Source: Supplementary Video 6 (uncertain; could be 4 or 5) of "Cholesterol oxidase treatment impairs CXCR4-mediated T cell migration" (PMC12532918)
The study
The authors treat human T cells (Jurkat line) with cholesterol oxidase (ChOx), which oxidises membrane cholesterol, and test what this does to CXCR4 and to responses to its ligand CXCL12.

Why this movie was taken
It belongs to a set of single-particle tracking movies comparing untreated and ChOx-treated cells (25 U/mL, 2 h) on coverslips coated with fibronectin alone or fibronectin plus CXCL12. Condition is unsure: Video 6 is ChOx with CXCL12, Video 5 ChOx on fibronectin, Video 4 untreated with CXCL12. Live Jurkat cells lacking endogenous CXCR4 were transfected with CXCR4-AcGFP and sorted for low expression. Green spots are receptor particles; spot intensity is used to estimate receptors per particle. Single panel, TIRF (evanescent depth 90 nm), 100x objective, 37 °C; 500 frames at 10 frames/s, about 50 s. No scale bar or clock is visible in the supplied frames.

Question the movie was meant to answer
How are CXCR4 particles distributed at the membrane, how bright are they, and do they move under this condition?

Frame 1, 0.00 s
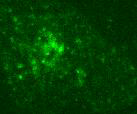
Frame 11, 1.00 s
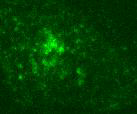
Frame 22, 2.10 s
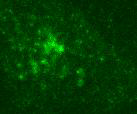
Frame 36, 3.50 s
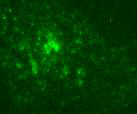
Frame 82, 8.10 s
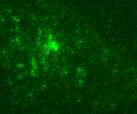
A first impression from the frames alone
The restless core appears pinned to fixed points at its margin. The notes treat the side-fringe spots as sub-pools that appear and fade. Comparing sampled frames, two of them seem to recur at nearly the same place. The fringe spot is visible at 0, 11.4, 12.8, 19.9, 21-23, 25.6, 28.5, 31.3, 35.6-38.4, 40.2-41.3 and 46.5 s. The corner spot is visible at 0, 12.8-14.2, 17.8-18.5, 24-27, 31-32.7 and 34.7-39.9 s. The core's tapered tip also returns to one place from about 8 s to the end. When the core loosens into a triangle (25-28 and 37 s), its corners fall on the corner spot, the tip and the old focus. This suggests receptor-loaded membrane or an endosomal cluster changing shape between tethers such as docking sites, adhesions or cortical actin nodes; that mechanism is inference. Camera hot pixels, or a regular compression pattern, could mimic fixed spots and must be excluded first.

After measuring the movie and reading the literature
Steady receptor spots, not tethers for the core
In one cell, small spots beside a bright receptor patch really do stay in place for 50 seconds, but they are present nearly all the time rather than returning, the patch's outline is not locked to them, and similar still spots lie elsewhere, so they are most likely ordinary immobile receptor clusters, with a camera artefact still possible for at least one.

Two tests that the pinning idea needs came out against it, and two could not be run (dark frames; actin, adhesion or Rab markers). Everything about shape rests on one cell in one movie.

The reader saw a restless bright core of CXCR4 fluorescence and proposed that it is held at two small spots and a tapered tip. The fixed spots are there. One lies at the lower corner; the fringe holds two, five pixels apart, which the reader probably merged. Each has a local maximum within two pixels in 96-100% of half-second averages, against a median of 4% for random margin points. Drift is negligible. Compared with injected static spots, the corner and the narrower fringe spot could be motionless; the broader fringe spot wanders somewhat more.

They do not appear and return. A maximum is found within one pixel in 91-96% of single frames, and no gap exceeds 0.7 s. The frames the reader listed differ little from the rest, apart from a modest excess at one fringe spot. The spots are not perfectly steady either: brightness drifts slowly beyond noise, and one fringe spot doubles.

The pinning is not supported. Where the core is said to form a triangle on its anchors, 0 of 4 windows has its vertices there, while 13 of 46 unrelated windows do at one threshold. The edge facing the corner or the tip is not consistently quieter than other directions. Nor are still spots peculiar to the margin: 9.1 per 1000 pixels there against 10.6 elsewhere in the cell. The most persistent class is somewhat denser at the margin, 7.3 against 4.8, but that is four sites. All 4 TIRF movies contain such spots; the one other movie with a core has six at its margin.

The corner spot is as wide as moving receptor particles and the brighter fringe spot changes brightness, so immobile receptor particles or vesicles are the best reading. The other fringe spot is as narrow as fixed spots outside the cell, so a camera pixel cannot be excluded; the corner's unusual constancy leaves a smaller doubt there.

The source paper reports an immobile CXCR4 fraction that rises with CXCL12, in text and Fig. 6, as do two earlier studies I opened. None of the passages read describes a core or fixed sites around it. By supplement order this is probably Video 4, untreated cells on CXCL12, so it should not be used as evidence about cholesterol oxidase. Tethering remains a guess, at about 4%.

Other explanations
1) Warm or hot camera pixels (about 20% for corner, about 50% for (38,38)). The decisive test, dark frames, is not available. For: fixed spots also occur outside the cell (in a strict 1,987 px dark corner about 6 distinct sites >0.7); (110,20), (84,56) and a dim one at (6,56) have FWHM 2.2-2.3 px, and (38,38) is 2.1 px. Against: (38,43) changes brightness and corner is particle-wide. (110,20) itself dims over the first 9 s, so even the outside spots are not all pure sensor defects. Matching spot constellations between movies found no convincing alignment, which is not decisive because the crops may not overlap.
2) JPEG block pattern (about 5%). For: an 8-px grid is measurable (2.24 vs mostly 1.3-1.5), corner is next to x=48 and the fringe spots next to x=40. Against: spots differ in width and time course.
3) Tethers pinning a deforming core (about 4%). Predicts vertices and a quiet edge at the sites; both tests failed. Only the threshold-75 edge gave a quiet corner, and it did not survive other thresholds. For: highly persistent sites (>0.9) are about 1.5 times denser in the margin than in the cell, but this is 4 sites.
4) Endosomal docking sites: untestable with one channel.

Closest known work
Nearest opened: PMC12532918 (source, opened): same cells and imaging; CXCL12 raises the immobile CXCR4 fraction. Left as new: only the position of a few immobile spots beside a core in one cell.
PMC11383527 (opened, passages): CXCL12 forms large, largely immobile CXCR4 nanoclusters, immobile 12% to 25%; same class of object, no core geometry.
PMC9315926 (opened, passages): immobile about 17% to 30% with CXCL12, and cites actin control of CXCR4 nanoclusters; no fixed sites at a core.
PMC5708734 (abstract only): cortical actin nodes, a candidate tether; not chemokine receptor.
PMC13113970 (abstract only): cytoskeletal pinning of membrane organisation, GPI-anchored proteins.
PMC9188588, PMC6889274 (abstracts only): sCMOS pixel variations cause image artefacts; relevant to the camera rival.

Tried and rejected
Edge variability at one threshold (75) first suggested a quiet corner and an unstable tip; repeating it at four thresholds and two centres showed neither is robust, so that contrast was withdrawn. Constellation matching across movies: best and second-best peaks similar in most pairs; not decisive. Fluctuation spatial profile to separate optical from pixel noise: uninformative, as neighbouring pixels are already correlated about 0.5. Excess fast variance at the corner (245 vs 130 matched) is shared by the changing spot at (80,72) (245 vs 85), so it does not identify a noisy pixel. Site density compared with fibronectin movies is confounded by expression and crowding. The first 'outside' mask included dim cell footprint; a strict dark corner still has fixed sites.

